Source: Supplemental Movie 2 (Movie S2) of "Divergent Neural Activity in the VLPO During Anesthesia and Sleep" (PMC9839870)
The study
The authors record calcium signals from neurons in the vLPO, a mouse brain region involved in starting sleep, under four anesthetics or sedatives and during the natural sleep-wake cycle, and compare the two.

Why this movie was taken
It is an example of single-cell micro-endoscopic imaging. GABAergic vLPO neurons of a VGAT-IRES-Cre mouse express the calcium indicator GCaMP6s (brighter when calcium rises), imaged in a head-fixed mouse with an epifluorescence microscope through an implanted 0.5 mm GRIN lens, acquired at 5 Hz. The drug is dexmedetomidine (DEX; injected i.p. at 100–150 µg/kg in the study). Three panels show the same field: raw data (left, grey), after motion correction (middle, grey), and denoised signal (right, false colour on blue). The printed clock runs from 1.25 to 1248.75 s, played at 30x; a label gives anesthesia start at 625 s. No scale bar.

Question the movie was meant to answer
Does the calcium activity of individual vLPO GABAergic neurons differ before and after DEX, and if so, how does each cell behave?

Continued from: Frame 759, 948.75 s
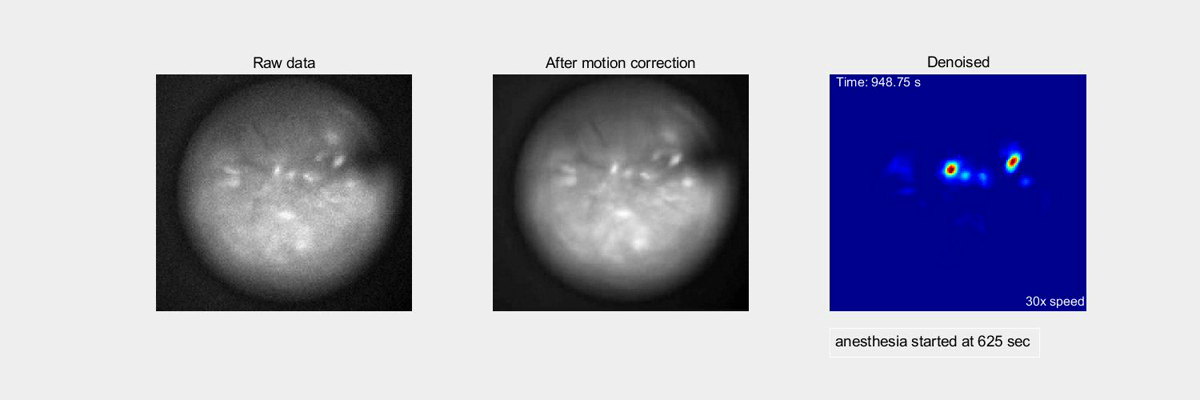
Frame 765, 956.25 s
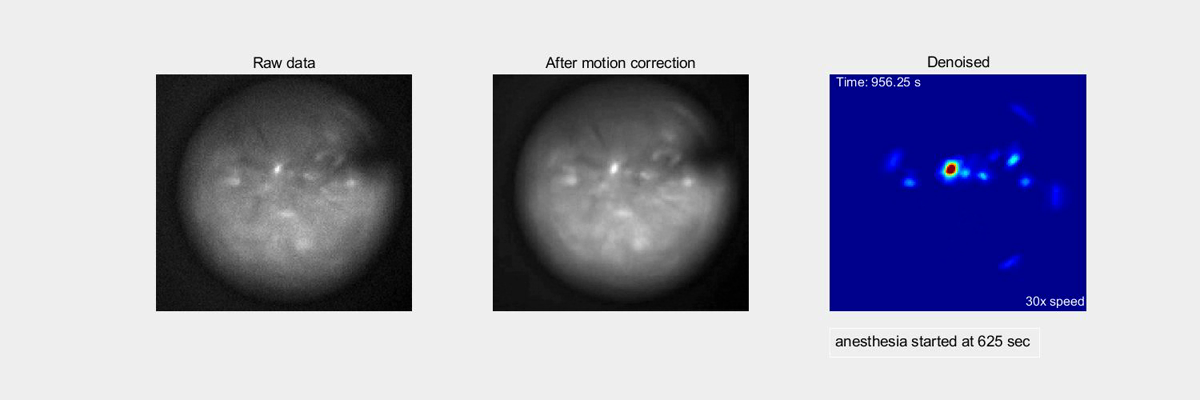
About 330 s after DEX, the two neurons that burst together now separate, so their pairing was brief. The lower central cell's calcium signal eases from 948.75 to 953.75 s while the cell beside the dark region stays strong. By 956.25 s the order reverses: the central soma brightens sharply, probably through a fresh burst, while the other falls to less than half its signal and its raw soma dims toward the tissue. GCaMP6s can decay this far in 2.5 s if spiking stops or thins abruptly. Somata barely move laterally, favouring changes in firing, though a small focus shift could contribute to the dimming.

The far-right cell, just below the fading one, brightens briefly at 953.75 s, in the raw image too, and then weakens. This divergence argues against a lasting shared drive; separate inputs, or only transient common input, fit better. DEX has still not held either main cell persistently on or off, whereas the upper central cell has stayed silent for five minutes. The new faint signals near the rim are probably edge or focus effects.

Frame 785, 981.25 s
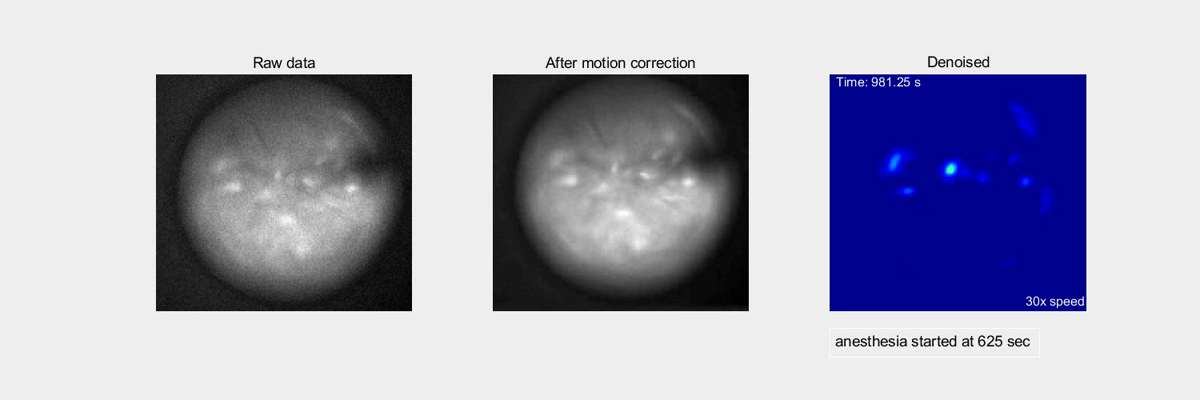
About six minutes after DEX, both leading vLPO neurons wind down, leaving the field quieter than at any other point in this interval. The lower central cell's calcium signal eases unevenly from its 956.25 s peak to a moderate level, its raw soma fading too, so its spiking probably thins out rather than stopping. The upper neighbour beside the dark region flares briefly at 958.75 s. The cell below it rebounds by 966–968.75 s, leads at 971.25 s with a bright raw soma, and is weak 5 s later. The main two overlap but peak and fade at different times, again favouring separate inputs. A cell just above the left cell is modestly active at 961 s and again from about 974 to 981 s, while the left cell itself is nearly silent.

An elongated structure near the lower rim brightens from 961 to 971 s in the raw image too, then fades, so I was too quick to dismiss all rim signals; it may be an active cell or process, though focus could contribute.

The split hot spots at 966.25 s accompany a tissue shift, so movement persists. This lull could be early DEX suppression, but earlier lulls reversed.

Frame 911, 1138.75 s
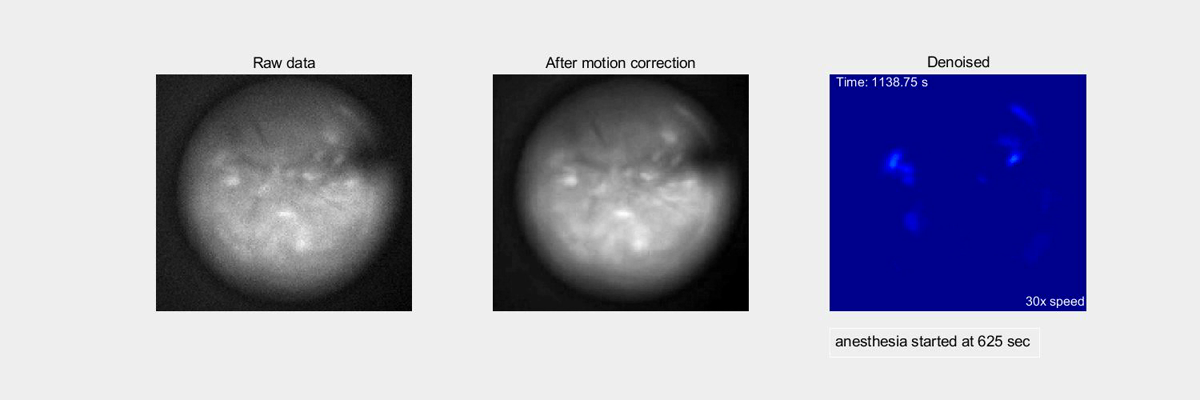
By eight and a half minutes after DEX, the vLPO neurons have diverged: the lower central cell falls quiet while the cell beside the dark region keeps bursting. The central cell still fires strongly around 1006–1014, 1026, 1034, 1046 and 1066–1079 s, then is nearly silent from about 1086 s, its raw soma fading too. Its baseline pauses lasted only a few seconds, so almost a minute of quiet is a real change. The cell beside the dark region stays bright from about 994 to 1021 s, then fires separate bursts, including 1041–1046, 1061 and 1096–1111 s.

The central cell's silence could reflect direct α2-mediated suppression or loss of wake-related drive, while its counterpart may be disinhibited. A gradual focus change could also weaken the central cell.

The left cell is active near 1034 and 1086 s, and the cell just above it fires at other times. A lower-rim structure flares at 1061 s in the raw image too, supporting real activity there. The brain still shifts at 984, 999 and 1016 s, with smeared signal, and then stays steady. This fits a calmer mouse, although the baseline also held a still stretch of more than four minutes. By 1138.75 s only weak signals remain.

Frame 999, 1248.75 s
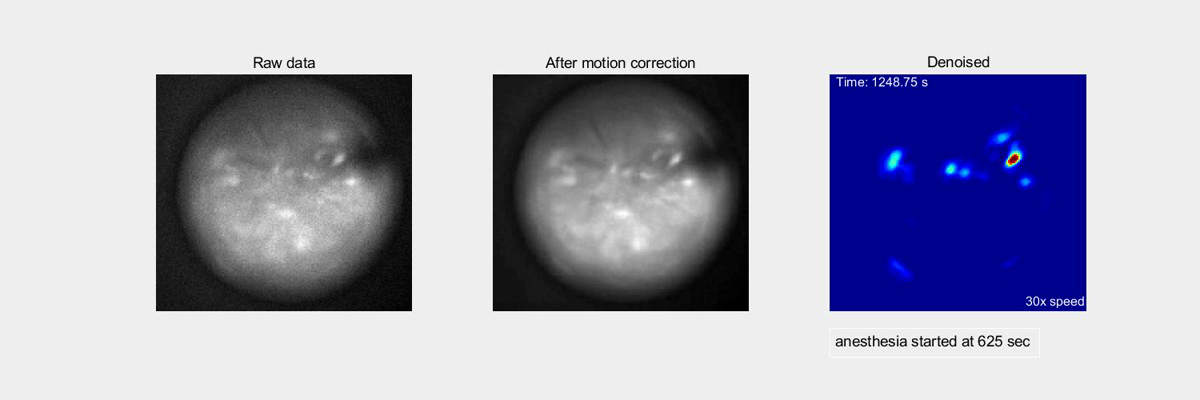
About ten minutes after DEX, the vLPO neurons are still firing in turns, and the lull at 1138.75 s was only a pause. The upper of the two neighbours beside the dark region leads at 1156.25 s and brightens in the raw image too, while the left cell is active near 1156–1166 s. The cell just above the left cell is strong at 1176 and 1221–1231 s, and the far-right cell leads from about 1186 to 1206 s. The lower neighbour, silent from about 1161 to 1241 s, has the strongest calcium signal and a bright raw soma at 1248.75 s, so it is probably bursting again.

The lower central cell fires only occasionally, near 1144–1149, 1171 and 1239 s, and carries modest signal at 1248.75 s beside an active in-between cell. It is strongly reduced but not abolished, whereas the upper central cell and the soma below the pair stay almost silent. Their reduced share could reflect α2-mediated suppression or lost wake-related drive, while the active cells may be disinhibited.

The somata stay steady, consistent with sedation. DEX therefore coincides with a redistribution of firing rather than uniform silencing or activation, though one recording without EEG cannot prove the drug caused it.

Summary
GABAergic vLPO neurons fire in separate, cell-specific episodes, which GCaMP6s reports as local calcium rises. Before DEX, the lower central cell was active almost continuously, with pauses of at most about 8 s. The upper central cell led at times, and the left and far-right cells fired intermittently. Apparent population bursts near 49, 471, 579–591, 936 and 1016 s coincided with tissue displacement and were mostly movement. One cell beside the dark region did brighten around the 471 and 579 s movements, in the second case before the tissue shifted.

Soon after DEX (625 s), the ensemble changed. The upper central cell flared until about 650 s and then stayed almost silent. From about 654 to 666 s the cell beside the dark region and two in-between cells switched on. The lower central cell kept bursting for over seven minutes, alternating with the cell beside the dark region, then fired only occasionally after about 1085 s. A cell just above the left one became prominent late.

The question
Yes, within this recording activity differs before and after DEX, and the cells do not change together. Three patterns appear in steady samples. Reduced early: the upper central cell was clearly active in about two-thirds of samples to 575 s and in none after 660 s; the left cell fell from 45% to about 20%. Reduced late: the lower central cell went from 92% to about 80%, then 15% after 1085 s. Activated: the cell beside the dark region rose from 2% to about 70% in the first minutes after 660 s, and the in-between cells rose from none to about 40%. The far-right cell fell quiet around the injection and then recovered to at least its earlier level. One recording without EEG, vehicle or a focus control cannot attribute all of this to DEX.

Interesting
First, the focal plane may have shifted slowly. From about 650 s the resting contrast of the left soma fell by about half and that of the soma below the pair by more, while two blurred bodies in the lower field changed little and the tissue showed no lasting sideways shift. Cells could thus have left or entered focus. Flashing of the new cells on and off shows real firing, but not that it began with DEX. Moderately confident; test with a calcium-independent red marker, z-stacks and vehicle injections.

Second, the cell beside the dark region was nearly silent before DEX except around movements, then burst for minutes. It may respond to arousal, or be a sleep-active cell released from noradrenergic inhibition. About half of imaged vLPO VGAT neurons were sleep-active and 44% wake-active in another study (PMC10179316). Its overlap with the lower central cell was no more than chance, so there is no evidence of shared drive. Low to moderate confidence; test by tracking the same cells through natural sleep with EEG/EMG.

Third, the two central cells weakened about seven minutes apart. In slices, some vLPO neurons are excited by noradrenaline and others inhibited (PMC13355658), so early and late losses could reflect withdrawn noradrenergic excitation, direct α2-mediated suppression or deepening sedation. Mice without locus coeruleus neurons still show DEX-induced sleep (PMC12541345), so local receptors deserve testing. Low confidence; test with an α2 antagonist and α2A-receptor deletion in VGAT neurons.

